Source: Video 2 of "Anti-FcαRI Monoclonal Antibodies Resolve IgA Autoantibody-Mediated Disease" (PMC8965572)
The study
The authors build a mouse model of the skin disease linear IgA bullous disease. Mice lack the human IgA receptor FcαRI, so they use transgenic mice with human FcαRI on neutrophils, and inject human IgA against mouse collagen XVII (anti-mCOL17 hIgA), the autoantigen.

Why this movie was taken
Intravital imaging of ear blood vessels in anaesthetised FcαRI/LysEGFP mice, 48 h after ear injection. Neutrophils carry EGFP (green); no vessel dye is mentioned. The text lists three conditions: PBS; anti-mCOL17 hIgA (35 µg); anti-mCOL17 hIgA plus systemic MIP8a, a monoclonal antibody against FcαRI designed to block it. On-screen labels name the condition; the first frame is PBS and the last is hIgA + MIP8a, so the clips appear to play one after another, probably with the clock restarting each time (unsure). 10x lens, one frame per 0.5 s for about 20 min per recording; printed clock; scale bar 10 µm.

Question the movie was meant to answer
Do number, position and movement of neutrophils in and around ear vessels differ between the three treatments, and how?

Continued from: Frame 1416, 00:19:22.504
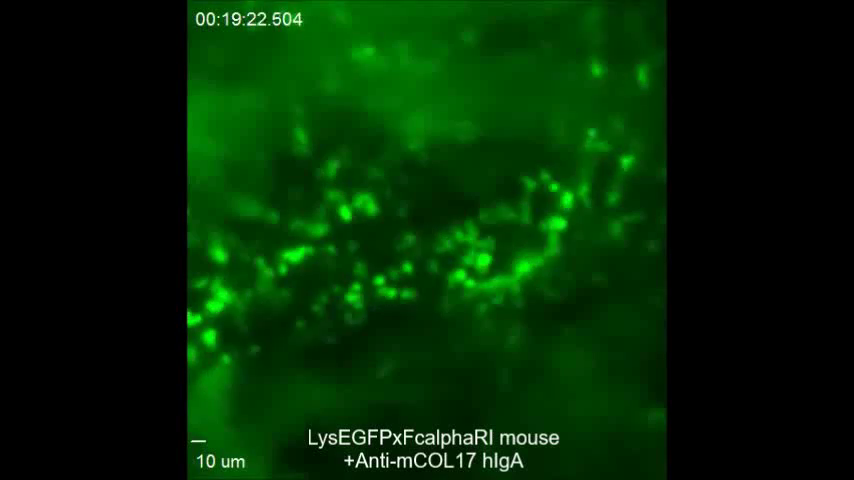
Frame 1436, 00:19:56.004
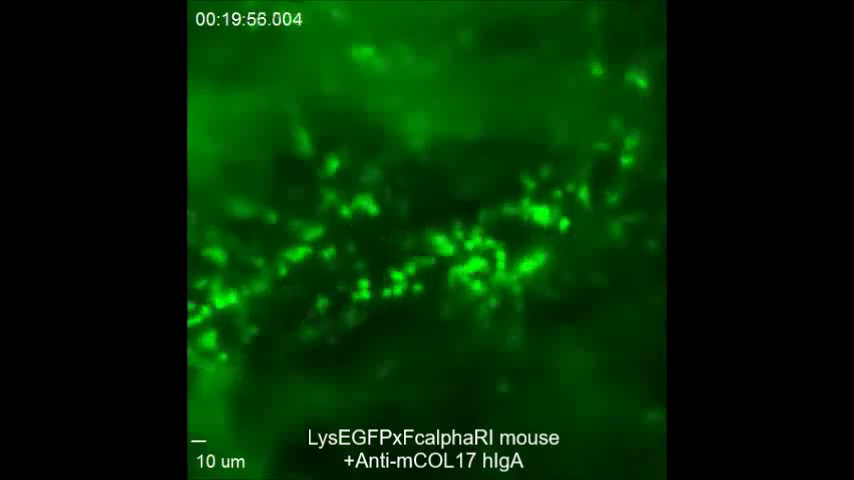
Neutrophils in the IgA-treated ear refill the cleared lumen at the bend, so the thin lining I described as the endpoint was transient. Within 14 s the 85 µm band loses its upper part, leaving a bright spindle of about 30 µm that stays on the outer wall through 19:56. Firm integrin arrest probably holds that core. The rest was more likely loosely attached cells strung out by flow than cells spreading on endothelium, although a focus shift could have broken up the band.

Beside the core, lumen cells cluster by 19:42, separate into round cells by 19:49, and pack together again by 19:56. Such rapid exchange fits weak neutrophil-neutrophil contacts forming and failing under shear. Cells above the bend also gather into a brighter group of about 20 µm, perhaps a new adhesive patch.

No exit is visible. The IgA recording thus ends with dense, renewing adhesion, the comparison for FcαRI blockade.

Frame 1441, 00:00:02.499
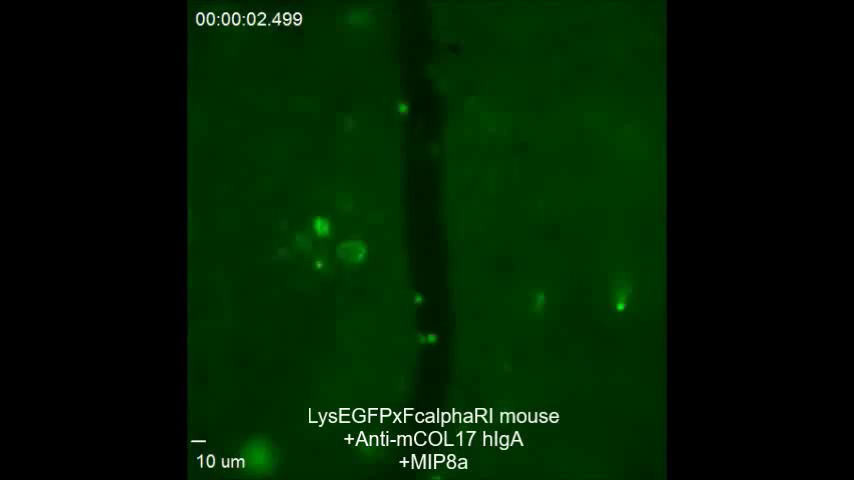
Neutrophils in the ear given anti-mCOL17 hIgA plus MIP8a are almost absent from the vessel wall, so by 48 h the IgA has not left the dense population seen without the blocker. This is a third recording with its clock restarted, not the IgA vessel emptying. Only four compact, round EGFP-positive cells, each about 7 µm, lie along one margin of a dark channel about 25 µm wide, against well over 50 in the IgA ear and five to fifteen in PBS.

MIP8a probably prevents FcαRI on neutrophils from engaging the bound IgA, so activation, LTB4 release and further recruitment never build. Fewer circulating neutrophils after systemic antibody, or imaging a narrower vessel, could also contribute.

The cells' position at the margin suggests contact with endothelium, but one frame cannot separate rolling from arrest. The ring-like body beside the vessel, about 20 µm across, is too large for a neutrophil; one view cannot tell a tissue structure from loose material, and the smaller bright spots near it are equally ambiguous.

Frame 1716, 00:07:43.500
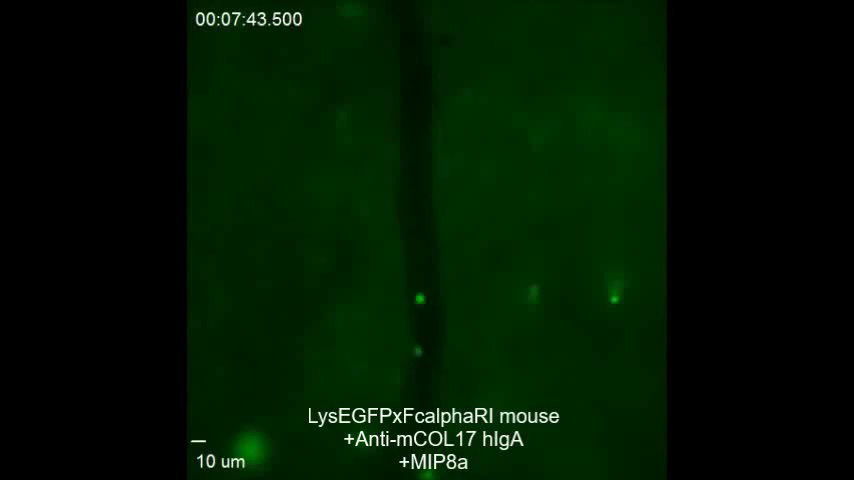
Neutrophils in the MIP8a-treated ear pass through the vessel a few at a time and do not build up. The first minute is the busiest, with up to five bright cells in a view; after that most views show none to three, below PBS and without the lasting clusters of unblocked IgA. The cells all travel one way along the channel. One that can be followed from 6:02 to 6:23 covers about 54, 30 and then 18 µm between views 7 s apart, so it slows from about 8 to under 3 µm/s as it enters the lower segment. Speeds of this order fit rolling, and no faster arrest follows, so the cell leaves within seconds.

The lower segment is where cells linger: they occupy its wall in nearly every view up to 1:02, and one keeps its place there from about 0:22 to 0:36. The spot is empty from 6:30 to 7:22 and filled again by 7:29, so later occupants are replacements. Without FcαRI signalling, rolling cells probably lack the activation needed for sustained integrin adhesion, though low traffic could also reflect fewer circulating neutrophils.

The ring-like body and its neighbours slide some 30 µm in 7 s and leave by 0:23, far too fast for cells in tissue, so they were probably loose material and not an infiltrate clearing. No exit is visible.

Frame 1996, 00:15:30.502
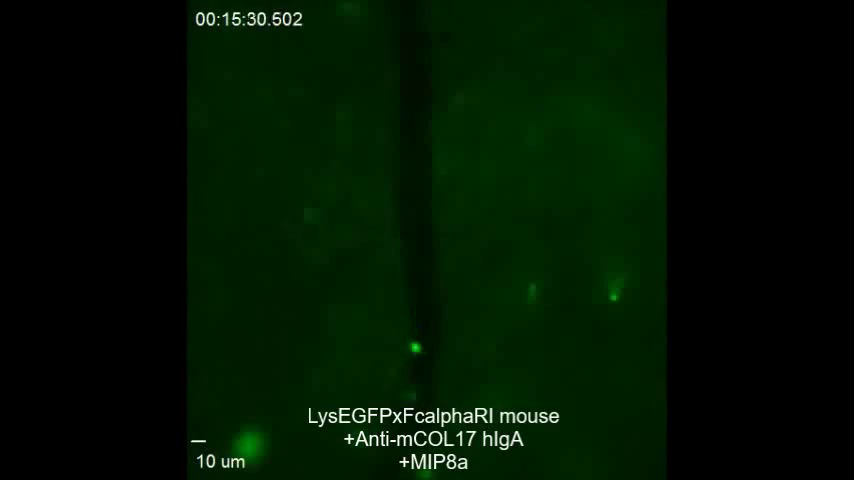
Neutrophils in the MIP8a-treated ear keep passing but in falling numbers, and long stretches of endothelium stay bare. Right after 7:43 a small burst of four gathers in the lower segment at 7:49 and has moved on by 7:56. Single cells follow, such as one that travels about 110 µm between 9:09 and 9:22, at roughly 7–10 µm/s. From about 10:00 the channel averages fewer than one bright cell per view, with gaps of 20–30 s or more, yet cells still cross at 12:09, 13:36 and 13:56. The bright, round neutrophil at the margin at 15:30 is also in transit: it lay about 24 µm upstream 7 s before, so it rolls at about 3.6 µm/s.

Its position falls within the wall stretch used at 6:23 and 7:43, where cells also appear at 9:02, 9:42, 10:22 and 13:36, nearly always for a single view. Successive rollers slowing on a preferred stretch, perhaps richer in selectins or in slower flow, would explain this better than arrest. The endothelium therefore still captures neutrophils, but with FcαRI blocked they probably lack the activation that lets them hold on and recruit others.

The tissue bodies beside the vessel stay in place and visible, so focus alone is unlikely to explain the low numbers. Low circulating numbers remain possible, and no exit or infiltrate is visible.

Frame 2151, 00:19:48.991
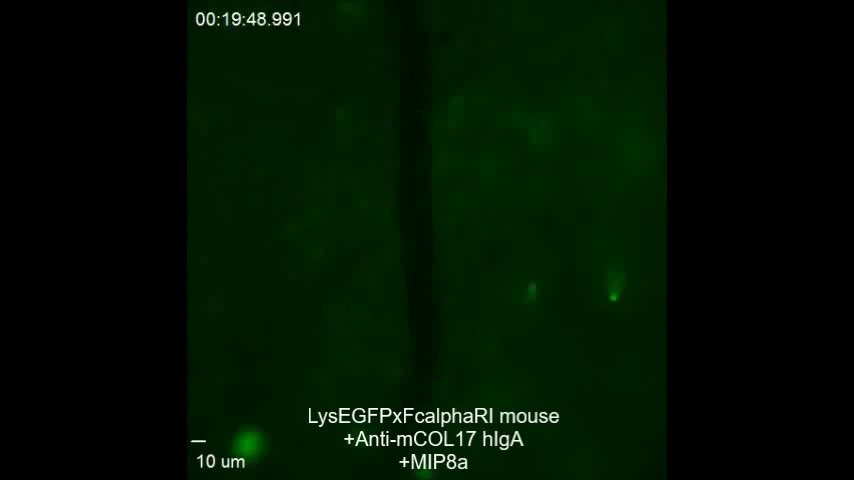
Neutrophils in the MIP8a-treated ear end the recording with only sporadic contact with the visible vessel wall. The bright cell on the lower segment at 15:30 is gone in the next view, 7 s later, so it rolled on instead of arresting. At 16:09 a neutrophil appears on the opposite wall near the upstream end, and others cross the lower segment at 16:23, 16:43 and 16:50, the last two views fitting one roller at about 3 µm/s. After that cells come minutes or tens of seconds apart, at 18:36 and 19:36 among others, and about one bright cell shows in every three views, down from two per view at the start. The tissue bodies stay in place, and the wall is bare at 19:48. One faint spot persists at the channel's lower end, partly hidden by the label, and is probably a tissue body.

Across the three recordings, PBS shows transient rolling with rare short holds, IgA dense adhesion with slowed movement, and IgA plus MIP8a rare, quick passages. This supports FcαRI as the step linking IgA to recruitment. Traffic below PBS suggests that vessel choice or fewer circulating neutrophils also contributes. No exit is visible.

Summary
Neutrophils in these ears roll, pause or arrest on vessel walls, and treatment changes the balance. In PBS, about five to fifteen EGFP-positive cells at a time pass in bursts along a venule-like channel about 20 µm wide at about 1.5–3 µm/s, probably selectin rolling. One wall cell holds still for at least half a minute (6:40–7:14). Traffic roughly halves over the recording.

In the IgA ear, well over 50 cells already line a wider, curved vessel at the start, so recruitment largely preceded imaging. Movement along the vessel is slow, about 0.6–1 µm/s at first and then 0.4 µm/s, and several wall groups keep their places for many minutes. A mass on the outer wall of the bend extends to about 95 µm by 8:02, thins to a band by 19:22 and leaves a small core at 19:56. Integrin arrest probably holds the cores, while lumen-side cells attach and shed. FcαRI engagement with LTB4 release, known from other work [PMC10111428], could sustain this, but neither was imaged.

With IgA plus MIP8a, zero to five bright cells are seen at a time. They pass at about 3–10 µm/s, seldom pausing, and fall from about two per view to one in three views.

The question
Yes, all three features differ. Number: few neutrophils in PBS, many with IgA, fewest with MIP8a. Position: scattered along the channel in PBS, crowded on both walls and in the lumen with IgA, rare at the wall with MIP8a. Movement: rolling in PBS, slow movement plus lasting arrest with IgA, quick passages with MIP8a.

The movie answers clearly for neutrophils inside vessels (compare PBS 0:00 and 19:56, IgA 8:02 and 19:22, MIP8a 19:48), but only partly for those around them. In the IgA ear, one cell moves about 28 µm outward from the wall between 5:21 and 14:41 at about 3 µm/min, and others crawl beside the protruding cluster, but crossing was never seen and small branches are possible. The cluster itself sends cells toward the vessel, so it is probably a feeder.

A companion recording from the same study, of an IgA-injected LysEGFP ear without human FcαRI, shows scattered cells along the vessel, about 15 rising to 30, and more than a dozen in the tissue, but no such crowded lumen. That supports FcαRI for the dense adhesion, while showing that some EGFP-positive cells gather without it. One vessel per condition, with differing calibre, brightness and focus, still limits attribution.

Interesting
1. The IgA ear slows neutrophils as well as adding more of them: traceable cells move at 0.4–1 µm/s against 1.5–3 µm/s in PBS, both faster than the roughly 10 µm/min of luminal crawling measured elsewhere [PMC4007766]. β2-integrin slow rolling is a likely cause; weaker shear in a wide, crowded vessel is the alternative. Moderate confidence in the difference, because faster cells escape views 7 s apart. Test: full-rate recordings, a flow tracer, and β2-integrin or LTB4-receptor blockade.

2. Traffic fades over 20 minutes in every sparse vessel: by half in PBS, to about a seventh with MIP8a, and from about 15 cells to three in the companion PBS ear without FcαRI. Rolling set off by handling may be wearing off, so part of the low MIP8a count may reflect timing, fewer circulating neutrophils or vessel choice. Fairly certain for the decline, low for the cause; focus contributes in PBS. Test: matched imaging delays, blood counts, an isotype control and several venules per mouse.

3. One wall stretch in the MIP8a ear is occupied in about a fifth of views, against a tenth or less for equal stretches elsewhere, and cells slow as they reach it. It may have more P- or E-selectin, or slower flow. Moderate confidence in the stretch, low in the cause. Test: stain selectins in vivo and measure flow along the vessel.

